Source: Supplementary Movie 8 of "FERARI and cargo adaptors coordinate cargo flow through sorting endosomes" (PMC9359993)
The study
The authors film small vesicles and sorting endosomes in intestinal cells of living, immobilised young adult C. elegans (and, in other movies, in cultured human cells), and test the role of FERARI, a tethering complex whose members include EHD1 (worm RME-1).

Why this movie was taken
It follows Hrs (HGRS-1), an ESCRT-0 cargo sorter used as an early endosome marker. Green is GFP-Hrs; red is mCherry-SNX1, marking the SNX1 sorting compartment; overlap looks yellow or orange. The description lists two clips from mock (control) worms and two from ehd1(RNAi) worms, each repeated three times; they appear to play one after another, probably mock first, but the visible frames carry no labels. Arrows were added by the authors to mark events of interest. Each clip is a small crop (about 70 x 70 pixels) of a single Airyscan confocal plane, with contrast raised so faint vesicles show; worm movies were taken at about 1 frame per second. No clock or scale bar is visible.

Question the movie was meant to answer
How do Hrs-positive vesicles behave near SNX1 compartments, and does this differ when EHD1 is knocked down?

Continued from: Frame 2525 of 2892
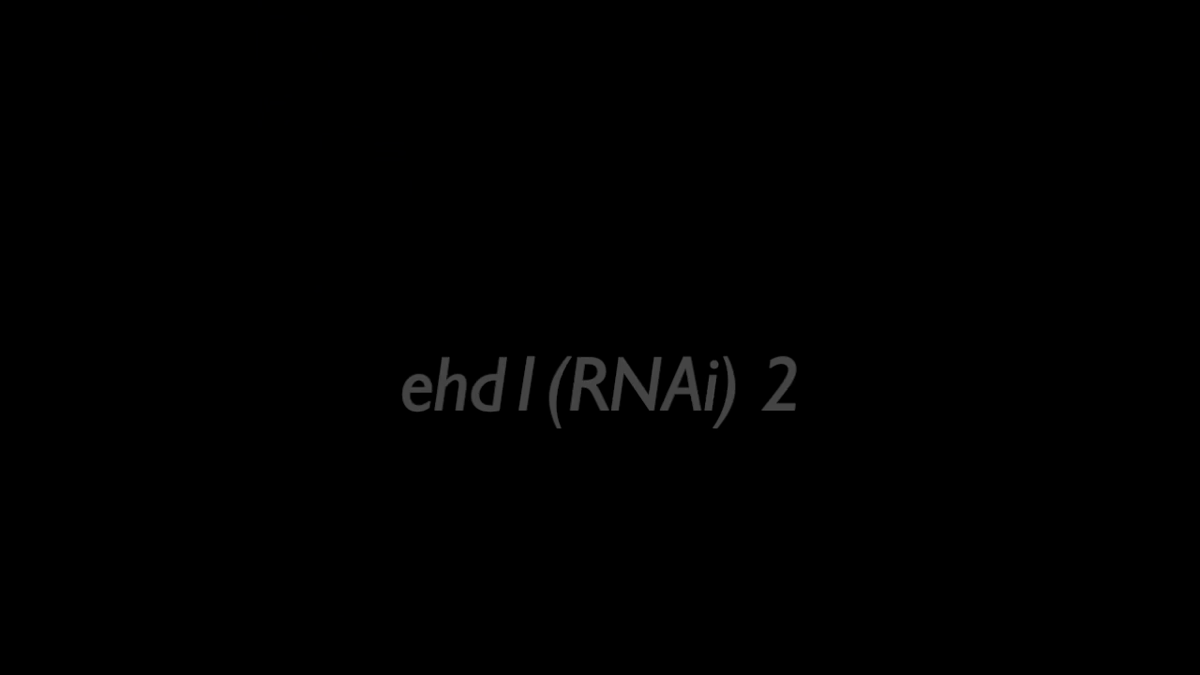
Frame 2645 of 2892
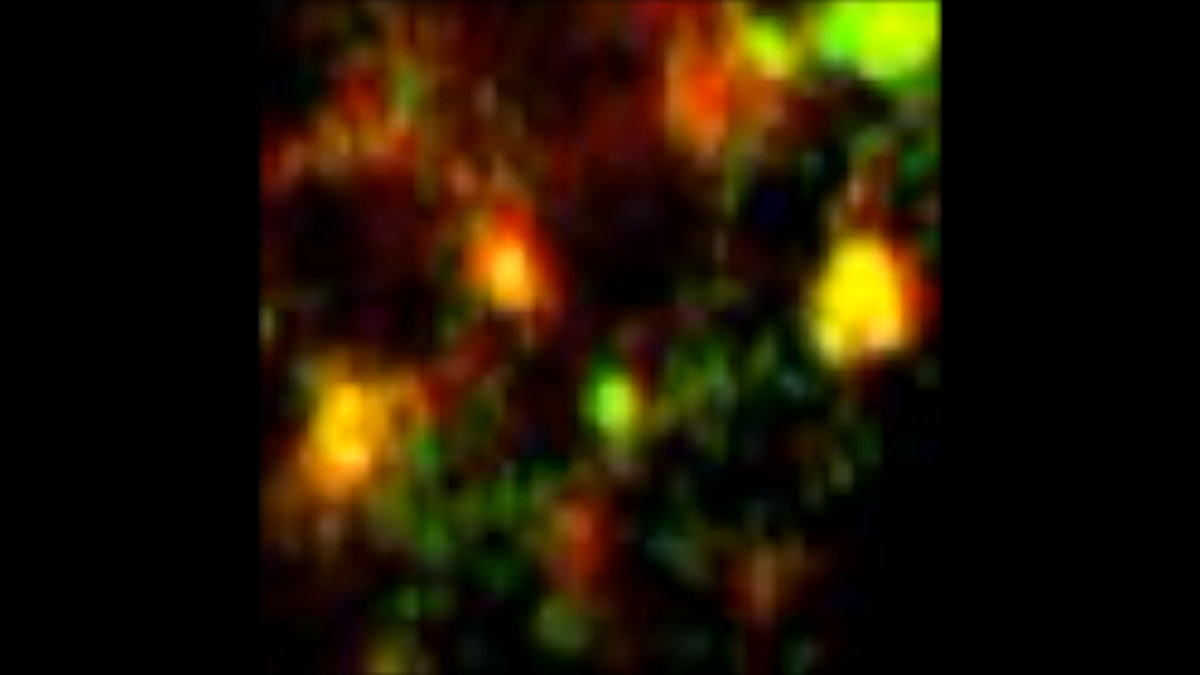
This second EHD1-depleted cell also keeps Hrs and SNX1 on shared endosomes, as the first did, so retaining mixed endosomes after knockdown is not peculiar to one cell. Three compartments carry both markers in different proportions. In one, SNX1 surrounds a smaller area of Hrs overlap; in another, strong overlap is flanked by an SNX1-rich rim on one side, consistent with separate retrieval and degradative domains or with a closely apposed neighbour. A large Hrs-rich endosome at the crop's edge has little SNX1 by comparison, and may be further along the degradative route.

A compact Hrs vesicle lies free between the mixed compartments, touching no bright SNX1 membrane, so it could be approaching, leaving or merely passing. A faint SNX1 strand between two compartments might be an uncut tubule, as EHD1 loss could produce, but it is barely above the raised background. One view shows neither contact time nor release, so the comparison with control stays open.

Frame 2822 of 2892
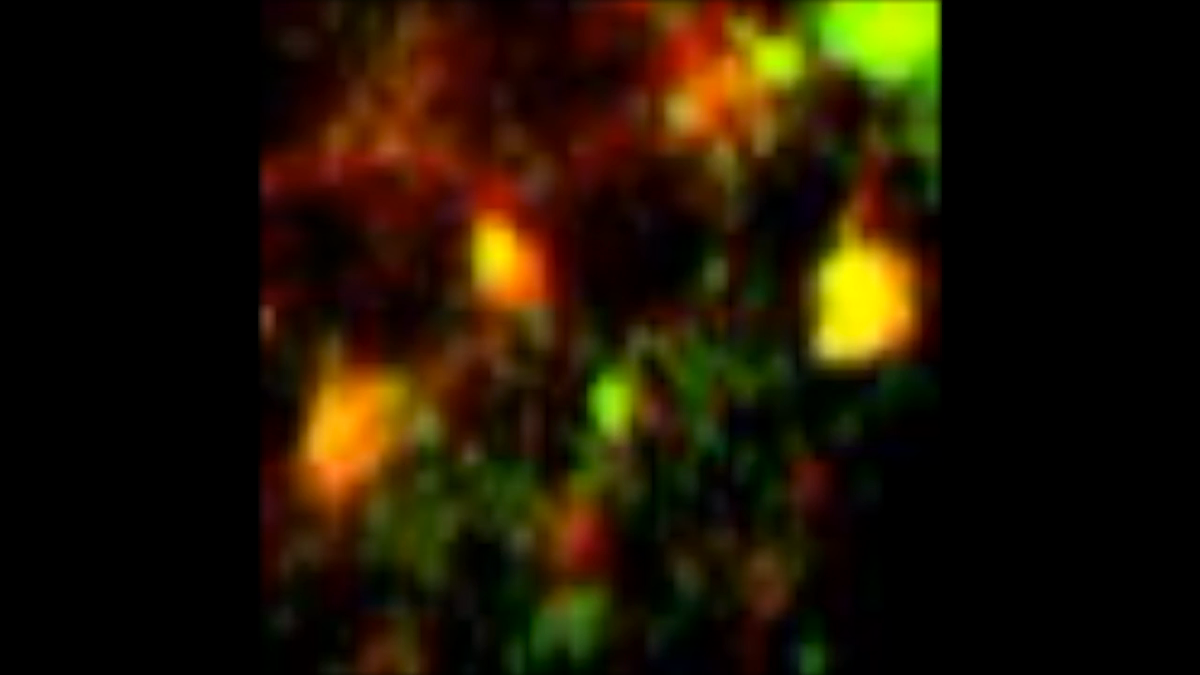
In the second EHD1-depleted cell, an Hrs vesicle makes a very brief visit to an SNX1 compartment, partly merges with it and comes away. The free vesicle noted earlier holds still for about 4 s, elongates toward the marked compartment and reaches its near end within the next second or two. For about 3 s it first abuts that end and then blends into it, so the compartment's Hrs rises and its tip stretches. A separate Hrs spot then stands off the tip, and a dimmer, looser Hrs patch settles near the vesicle's starting position. Because the signals blend, brief fusion is as possible as close docking.

After contact the compartment holds no more Hrs than before, arguing against full merger, though Hrs could also have dissociated or moved out of the plane. The clip then replays, and the stronger Hrs domain seen on the compartment belongs to the stage before contact, so it is not cargo delivered by the visit.

The faint SNX1 strand between two compartments fades as the vesicle docks and then returns, so an SNX1 tubule that drifts in and out of the plane remains possible; nothing shows that it is uncut for want of EHD1.

The knockdown clips both show contact and release, so Hrs vesicles probably need little EHD1 to leave. Residual EHD1 and the few selected contacts limit that conclusion.

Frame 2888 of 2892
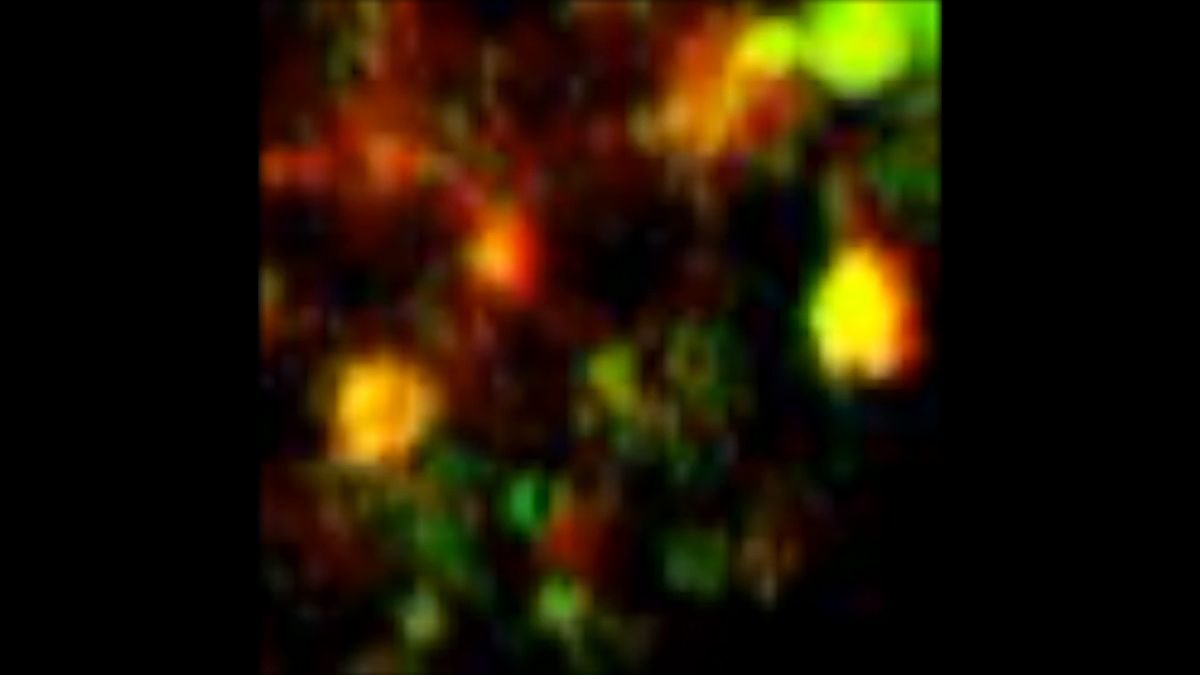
In this EHD1-depleted cell, the Hrs vesicle docks on the marked SNX1 compartment, may briefly share membrane with it, and then leaves. The vesicle starts free and compact, elongates as it moves, and disappears from its position as Hrs-rich membrane appears at the near end of the compartment. That end stretches into a distinct Hrs tip, and the tip then separates as a spot of its own, leaving the compartment SNX1-dominated. A dimmer Hrs patch with some SNX1 overlap then lies near the vesicle's starting position and tightens into a spot. The steps connect well enough to make departure the likely reading.

The whole contact takes about 3 s. While the signals are merged, Hrs on the compartment rises by about 40%, and afterwards it falls slightly below its starting level, so no lasting transfer of Hrs is seen. The departing patch has about 60% of the vesicle's earlier Hrs brightness but no more SNX1 than before, so its overlap reflects lost Hrs and does not show acquired SNX1. Hrs dissociation, spreading, or a move partly out of the plane could each explain the loss.

This is the final replay, not another event. Hrs vesicles can apparently leave without much EHD1, perhaps by another scission route or by undocking without fusion.

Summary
Worm intestinal cells sort internalised cargo on endosomes that carry Hrs, which holds ubiquitinated cargo for degradation, and SNX1, which marks membrane for retrieval and recycling. In both conditions many larger endosomes carried both markers in differing proportions, while smaller Hrs vesicles moved among them. In the first control clip (card "mock 1", frames 421-1371), an Hrs vesicle crossed between SNX1 compartments and stayed about 35 s before a dimmer Hrs spot appeared outside. In the second (card "mock 2", 1496-1971), one Hrs vesicle abutted an SNX1 compartment for about 5 s, crossed a gap, stayed at a second for about 8 s and left for deeper cytoplasm. The ehd1(RNAi) card appeared at frame 1976. In the first knockdown cell (2096-2521), Hrs and SNX1 coincided in one spot for about 5 s, then the Hrs vesicle moved away and a small SNX1 spot appeared near the site. In the second (card at 2525, cell 2645-2891), a vesicle docked, partly merged with an SNX1 compartment and came off within about 3 s. Each clip plays three times, so these are five marked contacts in all. Times assume one image per second.

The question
The movie answers partly. Hrs vesicles dock on SNX1 compartments and leave still recognisable as vesicles, closer to kiss-and-run than to full merger, in control and after EHD1 knockdown. No vesicle stayed stuck and no uncut link was seen, although a faint SNX1 strand in the second knockdown cell faded and returned. Release therefore seems to need little EHD1, or the vesicles dock without fusing. The marked knockdown contacts (about 5 and 3 s) lie at or below the short end of the control contacts (about 5, 8 and 35 s). That hints at weaker tethering and goes against a block in release. In the same paper's Rab5 movie, the vesicle in EHD1-depleted worms is described as showing little or no tethering. But an unmarked Hrs vesicle in the first knockdown cell stayed beside SNX1 membrane for about 10 s, so the ranges overlap. Five contacts chosen by the authors, single planes and unknown residual EHD1 cannot establish a difference.

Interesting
First, one control Hrs vesicle visited two SNX1 compartments in succession (1496-1970), docking the second time where a small Hrs spot already sat and remained. It might sample several compartments, with resident Hrs domains as preferred landing sites. Confidence is moderate, because its signal dims midway through the second contact; fast volumetric tracking with a photoconvertible cargo would test identity and transfer.

Second, the knockdown vesicles lost marker as they left: the first shed its SNX1 (2341 onward), and the second came off with about 60% of its earlier Hrs brightness while the compartment gained none (2645-2888). A brief membrane exchange or coat disassembly could do this, and so could movement out of the plane. Confidence is low to moderate; volumetric imaging of many contacts in control, RNAi and rme-1 null worms, with labelled FERARI, would test it and give real dwell times.

Third, both knockdown crops contain very bright Hrs-rich bodies several times larger in area than any comparably bright Hrs structure in either control crop. Blocked recycling could enlarge endosomes; in other work, rme-1 mutants fill their intestinal cells with large endocytic vacuoles [PMC1793994]. However, gut granules autofluoresce in both channels [PMC12317342], and the crops are few and contrast was raised. Confidence is low. Blind measurement of Hrs endosome volume in whole cells, with an unlabelled control and RME-1 rescue, would test it.

